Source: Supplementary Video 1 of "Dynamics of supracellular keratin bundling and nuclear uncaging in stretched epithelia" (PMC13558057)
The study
The authors grow monolayers of MDCK epithelial cells in a microfluidic device. Fluid pressure from the basal side lifts the monolayer off a low-adhesion circular footprint (80 µm wide), forming a dome whose cells are stretched. They film the keratin network during hours of sustained stretching.

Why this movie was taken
It is part of the basic description of keratin in a directed (pressure-inflated) dome at constant applied pressure (200 Pa in these experiments), with no drug or plectin mutant mentioned. The grey signal is keratin-18–GFP, a keratin filament marker; contrast appears inverted, so darker means more keratin. Green lines are computed cell outlines, segmented from a membrane marker and checked by hand; they are not a fluorescent signal. Single panel, confocal, probably a maximum projection of a z-stack. The printed clock runs from 10 to 650 min over 33 frames, about 20 min apart; time zero is probably the start of pressure, but this is not stated for the movie. Dome strain can fluctuate despite constant pressure. Scale bar 10 µm.

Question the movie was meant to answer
Does the keratin organisation of a cell change during sustained stretching, and if so, when and where in the cell?

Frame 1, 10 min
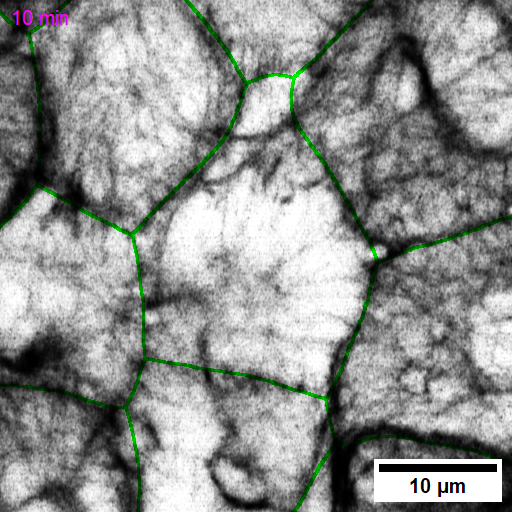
These MDCK cells form a dome, a one-cell-thick sheet held off its substrate by fluid pressure and therefore stretched in its own plane. Two filament systems matter here. The actomyosin cortex sets most of the active tension and remodels within minutes. Keratin 8/18 filaments, reported by keratin-18–GFP, form a softer and very extensible network that is anchored to neighbours at desmosomes; in other work it stiffens and bears load at large strain. Keratin also turns over slowly, so hours of constant pressure test whether the network merely deforms or reorganises.

At 10 min the central cell, about 27 µm long, holds a mostly fine, sparse mesh. Thin filaments run roughly perpendicular to its right-hand border, as expected if they anchor at junctions, although desmosomes are not labelled. Keratin is denser toward its narrow upper end, and a few short bundles lie near the left and lower borders. Neighbours differ: some have a diffuse mesh, while others already carry thick bundles, notably a curved one at upper right and one along a border at lower right. Pale areas may be nuclei or keratin-poor cytoplasm. One frame cannot tell whether these bundles preceded inflation or whether the mesh is under tension.

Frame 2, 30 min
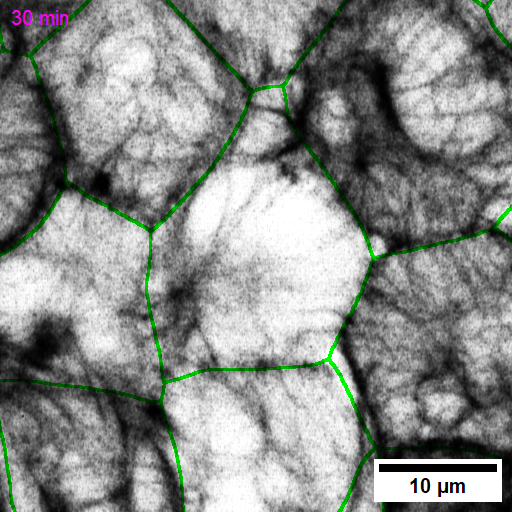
Over these 20 minutes the keratin network begins to rearrange, but without extra stretch of the central cell. Its outline shrinks by roughly a seventh, so it probably relaxed slightly as neighbours shared the strain differently, although projected outlines ignore tilt on the dome.

Inside, the fine mesh near its narrow upper end thins, while a short, dense bundle and small clump now lie against the upper-right border. The earlier short bundles near the left and lower borders give way to a diffuse patch beside the left border, and the keratin-poor interior looks clearer. Filaments may be sliding together and bundling; 20 minutes is short for much new synthesis, and a shift in the sampled cell height could contribute.

The upper-right neighbour keeps its thick curved bundle, with thin filaments now clearer across the adjacent pale area. Such bundles can therefore outlast small shape changes, while thinner ones rearrange sooner.

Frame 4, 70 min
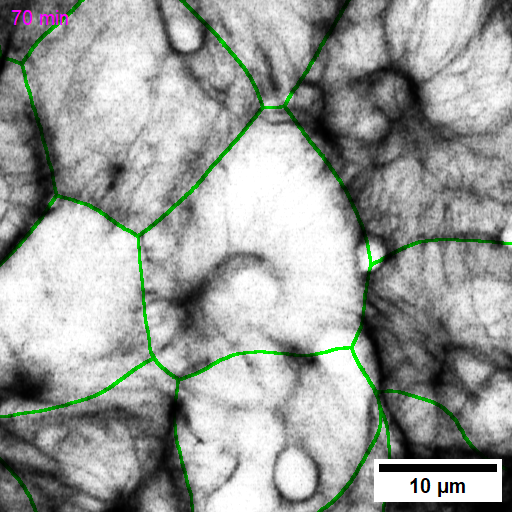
The central cell is gathering keratin into one thick bundle. By 50 min the bundle and clump near its upper-right border have gone, while the diffuse patch by its left border has extended into a faint arc. By 70 min that arc is compact and dark, and curves over a pale, round area. The surrounding mesh has become very sparse, but short filaments still reach toward the left border.

The cell's outline widened by about a tenth at 50 min, then returned to its 30 min area, so the bundle did not require lasting net stretch. Existing filaments probably slide and coalesce, perhaps helped by actomyosin flow, although total keratin cannot be judged and movement in depth may contribute.

The same sorting appears next door: the left neighbour's mesh clears while its dense clump stays, and the upper-right neighbour's old bundle becomes a compact hook. Two neighbours enclose pale ovals, 3–5 µm across, in keratin rims; these seem small for nuclei and may be vacuoles.

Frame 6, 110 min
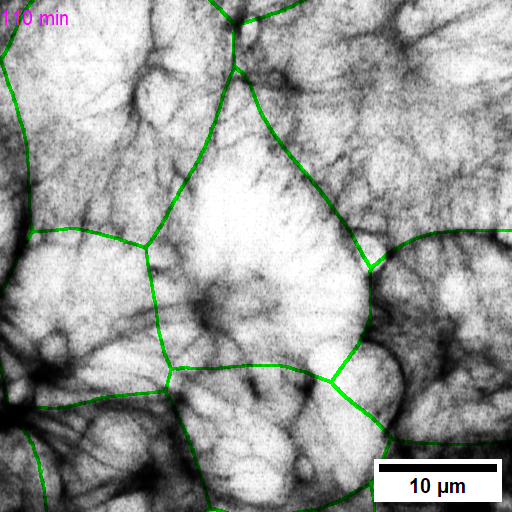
Bundling proves reversible here, while the sheet itself rearranges. The central cell keeps its arc around the pale, round body until 90 min. By 110 min both have gone, leaving a smaller clump near the left border and a diffuse patch. The upper-right neighbour's hook tightens into a ring, then disperses into mesh, so my earlier suggestion that such bundles outlast shape changes holds only briefly. The pale oval in the cell below also shrinks; these arcs may partly be keratin pushed around vacuoles, although movement in depth is possible. By 90 min the right neighbour also has a keratin-poor pocket about 5 µm across, edged by a dark arc, at the corner it shares with the central cell and the cell below; filaments may have drawn back from that corner.

The central cell's outline expands by nearly a fifth at 90 min, then returns to its 70 min area as a taller, more pointed cell. It loses its short contacts at the top and lower left, where its flanking neighbours now touch: two apparent neighbour exchanges, which probably relieve local strain.

Thin filaments still reach from the clump to the left border, opposite strands converging on the left neighbour's clump. This suggests, without proving, desmosomal coupling.

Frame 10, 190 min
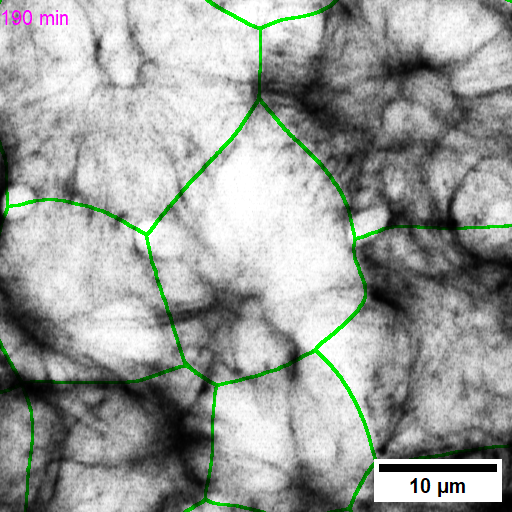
The sheet keeps adjusting and the keratin rebuilds, with no net stretch of the central cell. It rounds up, ending shorter and perhaps a tenth smaller. Its flanking neighbours lengthen their shared contact at the top, but between 170 and 190 min the cell regains contact with its lower-left neighbour. That earlier exchange was therefore a reversible fluctuation, not lasting strain relief.

The central cell's clump persists to 170 min, then by 190 min extends into a thick bundle reaching the left border, with an arc descending to the lower border. There it meets a strand in the cell below, visible since 150 min, which is consistent with desmosomal coupling. Keratin coarsens in the upper-right neighbour too: an aster condenses into a bar by 190 min, and dense patches form near the top vertex. Sliding and lateral association of filaments could explain this; new synthesis cannot be excluded.

One growing pale oval lies along the border between the two right-hand neighbours, at the corner where they meet a third cell, with a dense keratin node beside it on the border. Filaments drawing back from the corner and gathering at that node could leave such a pocket, though a vacuole or a gap between cells is not excluded.

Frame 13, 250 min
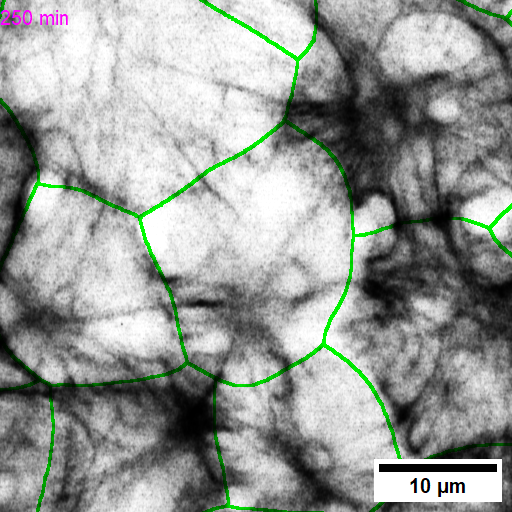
The keratin network is concentrating into hubs with radiating strands in some neighbours, while the central cell keeps almost the same projected area as it becomes shorter and broader near its top. In the upper-right neighbour, dense patches near the top vertex merge progressively into a star-shaped hub. One arm ends at that vertex, and straight strands run to its lower border, where strands from the next cell meet them at dense nodes. The lower-left neighbour's clump likewise becomes a compact star.

The central cell shifts keratin inward and clears a corner instead. Its clump fans out by 230 min and filaments spread into its pale middle, where keratin rises from about four fifths of the cell's average to near that average by 250 min. Over the same hour a keratin-poor pocket opens at the corner shared with the left and upper-left neighbours, from almost nothing at 190 min to 15–20 µm², while short bundles still reach the middle of the left border. Filaments held along the borders and drawn inward would empty a corner in this way; a nucleus or other organelle pressed into it is possible, as none is labelled.

The left neighbour forms an aster at 210 min that then spreads. The upper-left neighbour's mesh thins to sparse, straight filaments, some aligned with filaments in the central cell across their shared border. This is consistent with mechanical coupling, though straightness alone does not prove tension.

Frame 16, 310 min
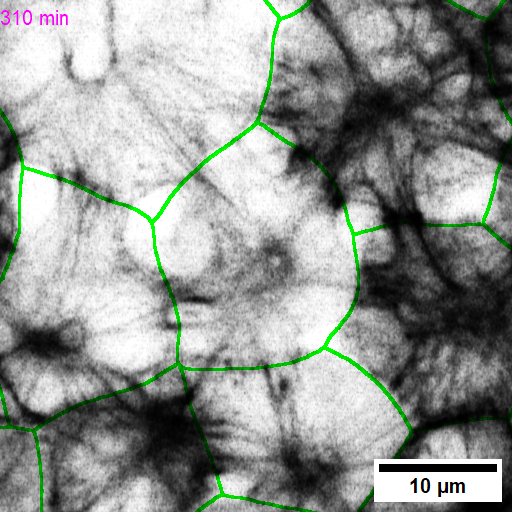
Keratin keeps concentrating into hubs tied to cell borders, while the central cell's projected area hardly changes. The left neighbour's spread aster condenses again by 290 min into a compact star, as much of its surrounding mesh clears, so hubs can disperse and re-form. The upper-right neighbour's hub draws back from the top vertex but keeps thick arms; by 310 min two reach dense nodes on its border with the central cell.

On that neighbour's lower border, the two older nodes, matched by strands in the next cell, move from nearly 4 to about 2 µm apart although the border barely shortens. Junctional anchor sites may be drifting together, perhaps pulled by merging bundles; desmosomes are unlabelled.

The central cell still forms no large hub, but its keratin distribution turns inside out: the pale interior fills with mesh by 270 min, and the middle of the cell is now denser than the zone along its borders. The pocket at its upper-left corner persists, the left neighbour clears on the other side of the same corner by 310 min, and a second pocket of roughly 10 µm² or more forms at the central cell's lower-right corner. Clearing on both sides of a border suggests that neighbouring networks respond together. The cell retains short bundles at its left border and, from 270 min, gathers a keratin ring around a pale spot, possibly a small vacuole. Its contact with the lower-left neighbour shrinks almost to a point, again showing a labile junction.

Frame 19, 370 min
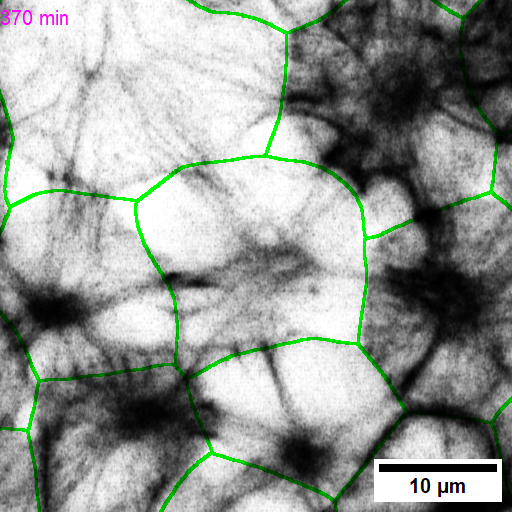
Keratin now converges on one compact hub in most neighbours, with fewer, thicker links to their borders. In the cell below, parallel strands merge into one straight strand by 350 min, running from its upper border to a dense hub. The right-hand neighbour's broad mass also compacts. The two nodes on its border with the upper-right cell fuse into one by 350 min, supporting drift of anchor sites as bundles merge. The upper-right hub spreads into a star at 350 min, then recondenses, with a thick arc to that node. Lateral zipping of existing filaments, perhaps aided by actomyosin flow, fits best.

The corners empty as the hubs form. The central cell's upper-left pocket reaches about 25 µm² by 370 min and has cleared on the left neighbour's side too, and by 350 min the upper-right neighbour has a similar pocket at the top vertex. Links to borders therefore survive mainly between corners.

The central cell's projected area rises by about a tenth at 330–350 min, then returns as the cell becomes shorter and broader. Its keratin ring widens to about 2 µm until 350 min, then gives way to a diffuse band near the left-border bundle, where a faint strand from the left neighbour's hub points. This suggests coupling across cells, without proving tension. Its lower-left contact lengthens to about 3 µm, then halves, so it remains labile.

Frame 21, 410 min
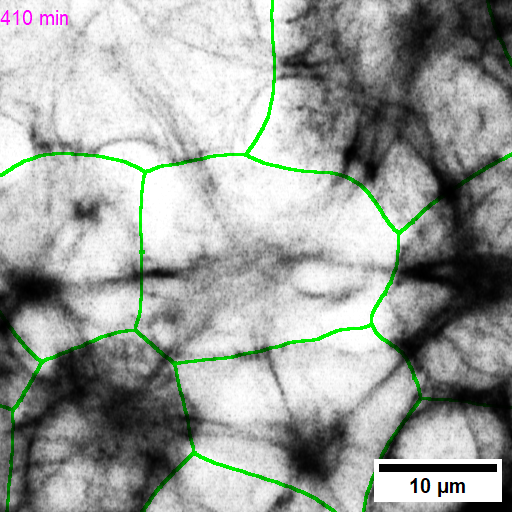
The central cell's keratin now forms a chain across three cells, just as the cell is stretched along it. At 370 min only a faint strand led from its diffuse band toward the right border. By 390 min a thin arc spans from the left-border bundle to that border. By 410 min it is straighter and meets two thick arms of the right neighbour's hub; at the other end it lines up with the left neighbour's hub. The cell's projected area, unchanged at 390 min, then rises by about 15%, mainly by lengthening between those hubs. The chain was therefore forming before the stretch, which probably straightened it; desmosomal load transfer is plausible, but tension is unmeasured.

A second link joins the hub of the cell below to the right neighbour's. Elsewhere, the upper-right hub loosens into strands ending near borders, although its border node persists, and the lower-left star becomes diffuse, so hubs remain reversible. The central cell's lower-left contact lengthens to over 4 µm.

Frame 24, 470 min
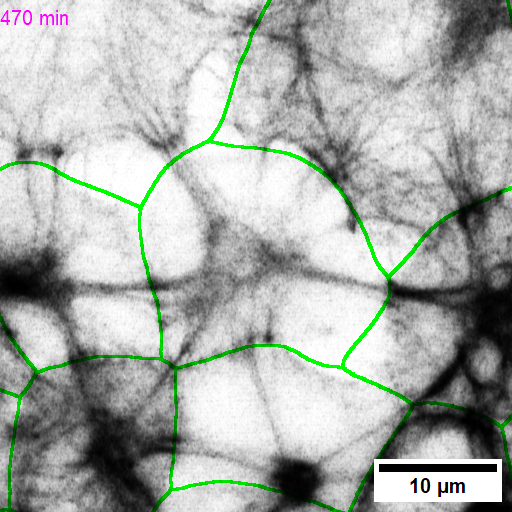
The central cell now assembles a hub of its own, a loose star tied to several neighbours. By 430 min its diffuse keratin gathers mid-cell. By 470 min distinct arms reach the left, right and upper-left borders and the lower-left corner. The upper-left arm meets filaments of the next cell converging on the same border, consistent with desmosomal coupling. Between the arms lie keratin-poor sectors: at 450 min those at the upper-left and lower-right corners each cover about 20 µm². The star and the empty corners thus look like two sides of one rearrangement, in which filaments merge into a few arms and leave the space between them bare.

The stretch seen at 410 min was transient. The cell's projected area falls by almost a fifth by 450 min, as it shortens along the chain, then recovers. The chain's arms stay fairly straight throughout, so my suggestion that stretch straightened them is weakened; bundling or pull from the hubs may suffice.

The hub in the cell below compacts into a dense ball, and the lower-left star re-forms. The upper-right hub instead disperses into mesh, leaving a fainter border node, so sorting remains cell-specific and reversible.

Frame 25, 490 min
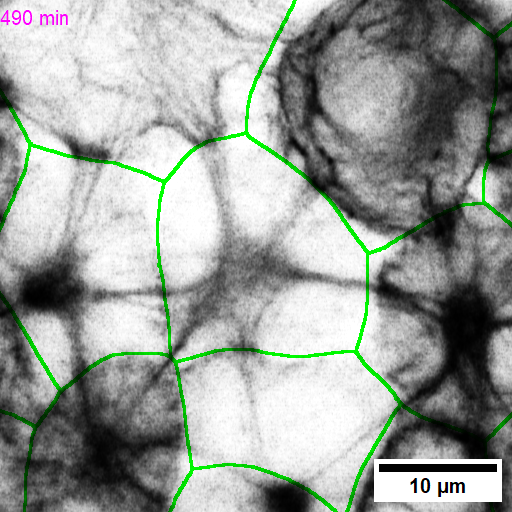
The upper-right neighbour has abruptly reorganised its whole keratin network, possibly because it is rounding up for mitosis. Its mesh has become dense, curved layers around a pale body about 8 µm across. The keratin mass draws back from two cell corners, yet its outline still meets its neighbours and a short strand reaches the old lower-border node. In other work, mitotic MDCK cells round, grow taller and deform their neighbours [PMC4696517], and diffuse keratin rises as mouse trophectoderm cells enter mitosis [PMC4355630], so the hub's earlier dispersal might have been preparation. Without a DNA marker, contraction before extrusion remains possible. A taller cell would also look darker in projection.

The surrounding sheet shortens too. The central cell loses roughly an eighth of its projected area, and its flanking hubs move from about 40 to 35 µm apart, through local contraction or a dip in dome strain. The chain between them stays fairly straight, so it does not visibly buckle. The central star persists, with wide keratin-poor corners between its arms; its lower-left arm sharpens at that corner, opposite a matching strand, as the labile contact there shrinks almost to a point.

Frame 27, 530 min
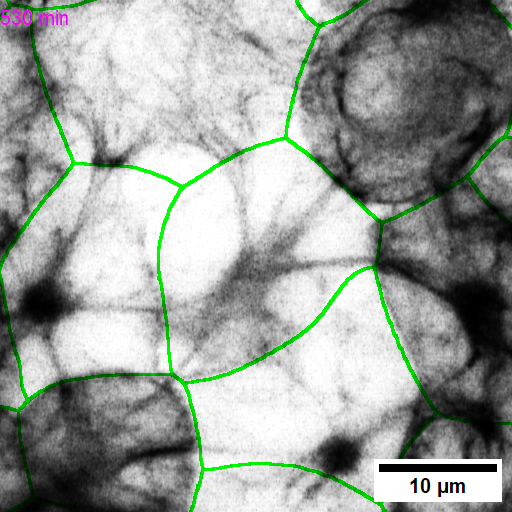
The central cell's junctions are remodelling around its keratin chain. Its contact with the right neighbour shrinks from about 8 to 4 µm, mostly by 510 min, as the cell below extends along that neighbour. The shrinking border's lower vertex arrives at the chain's attachment by 530 min, where the right hub's arms have merged into one thick bundle. Keratin might stabilise that site, but active junctional tension could drive the shortening independently. Projected area dips by about a tenth at 510 min and almost recovers, so this is mainly shape change.

The central star is also redistributing. Its left and lower-left arms become diffuse while an arm toward the upper-right border sharpens. With less keratin on its left side, the empty zone at the upper-left corner widens from about 30 to over 40 µm², roughly a sixth of the cell. The left neighbour's hub compacts into a ball and its strand fades, so the chain weakens on that side; the strand in the cell below disappears too.

The upper-right neighbour keeps its dense keratin layers while its pale body narrows to roughly 5–6 µm. No division furrow or extrusion is visible, so mitosis remains unproven.

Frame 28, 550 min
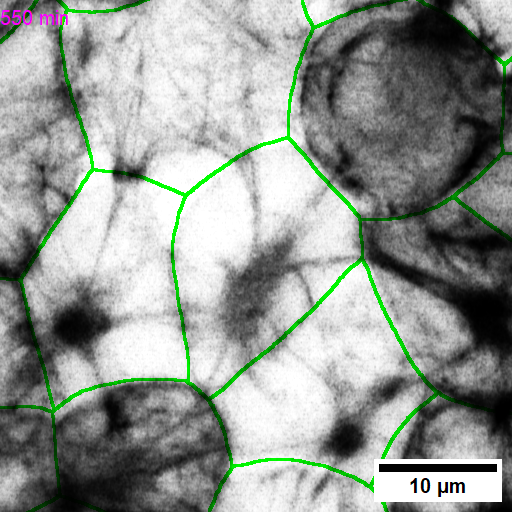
The upper-right neighbour is rounding up, as a cell would for mitosis or before leaving the sheet. Its lower and left borders now bulge outward into a near-circular outline about 18 µm across. Its layered keratin gives way to a diffuse grey interior, with thick bundles left mainly near the cell edge. A diffuse rise fits keratin behaviour at mitotic entry in mouse trophectoderm [PMC4355630], but no division is visible, and neither DNA nor cell height is reported, so extrusion is not excluded.

The central cell loses roughly 15% of its projected area and its lower border straightens. The left neighbour narrows too, and the flanking hubs move from about 37 to 35 µm apart, so local contraction or a dip in dome strain is likely. Meanwhile its diffuse star condenses into a compact, spindle-shaped patch, beside a still empty upper-left corner. The upper-right arm fades, but the right arm persists, with a short branch now visible toward the lower border. Bundling therefore does not require concurrent stretch.

In the lower-left neighbour, a thick bundle gives way to longer, thinner strands, and a dense node lies about 1 µm back from the upper border; one frame cannot show whether it detached.

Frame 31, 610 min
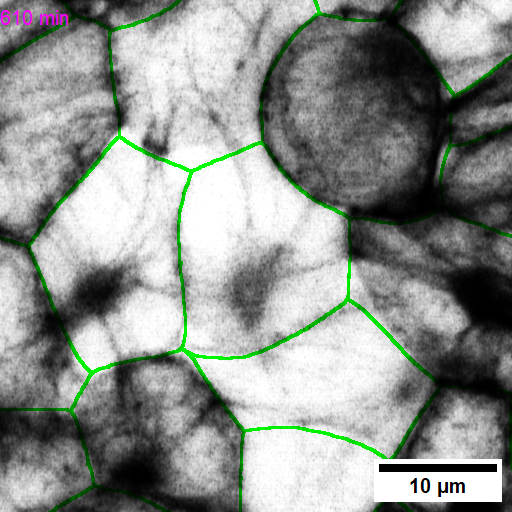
The sheet's junctions remodel while its keratin hubs follow separate courses. The central cell's contact with the right neighbour lengthens from about 3.5 to over 8 µm by 590 min, then settles near 7 µm, so its earlier shrinkage was reversible. The lower vertex slides away, but the thinning right arm still ends partway along that border; keratin did not hold the vertex in place. The central cell's projected area rises by about a tenth by 590 min, then falls by nearly a fifth; its patch persists mid-cell with fainter arms, and the upper-left corner stays almost free of keratin.

The left neighbour's hub elongates toward its left border, opposite dense keratin next door. A strand below it meets the lower-left cell's node, which reaches the border by 570 min, so that link is again continuous across the two cells. In the cell below, the compact ball instead disperses toward the right border, perhaps through filament unbundling or movement in depth.

The upper-right cell tightens to roughly 16 µm wide, with diffuse interior keratin. It has neither divided nor visibly left the sheet, so the cause of its rounding stays open.

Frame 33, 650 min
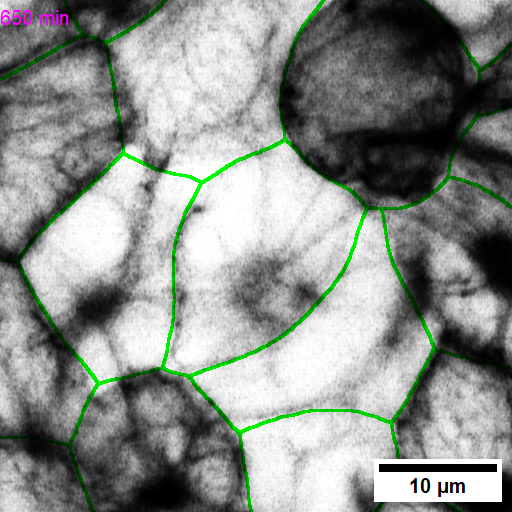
The central cell and its right neighbour part in another apparent neighbour exchange, so their keratin link did not keep them joined. Their contact shrinks from about 7 µm to 4 µm by 630 min and is gone by 650 min, as the cell below extends up to touch the rounded cell. Junctional tension and neighbour movement could drive this. The central cell's projected area rises by under a tenth; its right arm is no longer distinct, and its patch loosens into a partial ring with a clump by the lower-right border. The right neighbour instead builds a thick bundle opposite a band in the cell below, suggesting new coupling.

The upper-right cell remains round and undivided about 100 min after rounding, with a thick keratin bar across it. That is probably long for an ordinary mitosis, so arrest or impending extrusion are alternatives.

Over the movie, fine mesh gave way to hubs in several cells, but hubs and links remained reversible. The more lasting change in the central cell is where its keratin lies: from denser along the borders to denser in the middle, with the upper-left corner left nearly empty. Its projected area meanwhile fell by about 40%, so this did not follow a steady gain in spread area.

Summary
Fluid pressure holds this MDCK sheet stretched. Actomyosin probably supplies most active tension, while keratin forms an extensible network, presumably anchored between cells at desmosomes. At 10 min the central cell held a sparse, fine mesh, denser along its borders than in its middle, though some neighbours already had thick bundles. By 70 min its keratin had gathered into an arc, which dispersed by 110 min and rebuilt as a border-reaching bundle by 190 min. Between about 190 and 310 min its middle filled with keratin while pockets at its corners emptied, first and most clearly at the upper left. From about 250 min, neighbours sorted keratin into compact hubs with radiating strands, widespread by 370 min. By 410 min the central cell's strands completed a chain between two neighbouring hubs, and by 470 min it had its own loose star, with bare corners between the arms; the star later condensed and then loosened into a partial ring. Sliding and bundling of existing filaments probably dominate, but turnover and movement in depth were not excluded. Junctions kept remodelling, and the central cell lost contact with its right neighbour by 650 min. The upper-right cell layered its keratin at 490 min, rounded by 550 min and had not divided by 650 min.

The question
Yes, keratin organisation changes, in time and in place. Bundles come and go from the first hour, but the more lasting change in the central cell falls between about 190 and 310 min. Keratin away from the borders rises from about two thirds of the cell's average at 10 min to that average near 250 min and about one and a half times by 370 min (compare 10, 250 and 370 min). The space that empties lies at the corners where three cells meet: the upper-left pocket is nearly absent at 170 min, covers 15–20 µm² within the central cell by 250 min and over 40 µm² by 530 min, and the neighbours clear on their side too. Remaining strands mostly reach borders between corners, often opposite strands next door. Timing differs between cells, and hubs can disperse, as in the central cell by 650 min. The central cell's projected area fluctuates and falls by about 40% overall. Without a pre-stretch frame, an unstretched control or strain measurements, this movie cannot identify stretch as the cause.

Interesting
1. Corners empty on several sides at once. Bundles merging between mid-border anchors could draw filaments out of corners; a nucleus pressed into the gap or thin cytoplasm could look alike. I am confident of the emptying, not of its cause. Test: add nuclear and cytoplasmic labels in z-stacks, and ask whether corners empty in plectin-deficient or unstretched cells.

2. Keratin strands meet across borders, and two border nodes merged by 350 min, as if desmosomal sites drift together while bundles zip. Yet the central cell and its right neighbour separated by 650 min despite their earlier link, and the linking arm was no longer distinct by then, so order is unresolved. Alignment is clear; tension is not shown. Test: image desmoplakin with keratin, cut one strand by laser and measure recoil in both cells, and compare neighbour-exchange rates in desmoplakin-depleted domes.

3. The upper-right cell's keratin reorganised before its outline became near-circular, and it stayed round for about 100 min. Prolonged mitosis or impending extrusion are both possible; I am fairly confident of the sequence, not the cause. Test: add histone and caspase reporters, film longer, and check height in z-stacks.

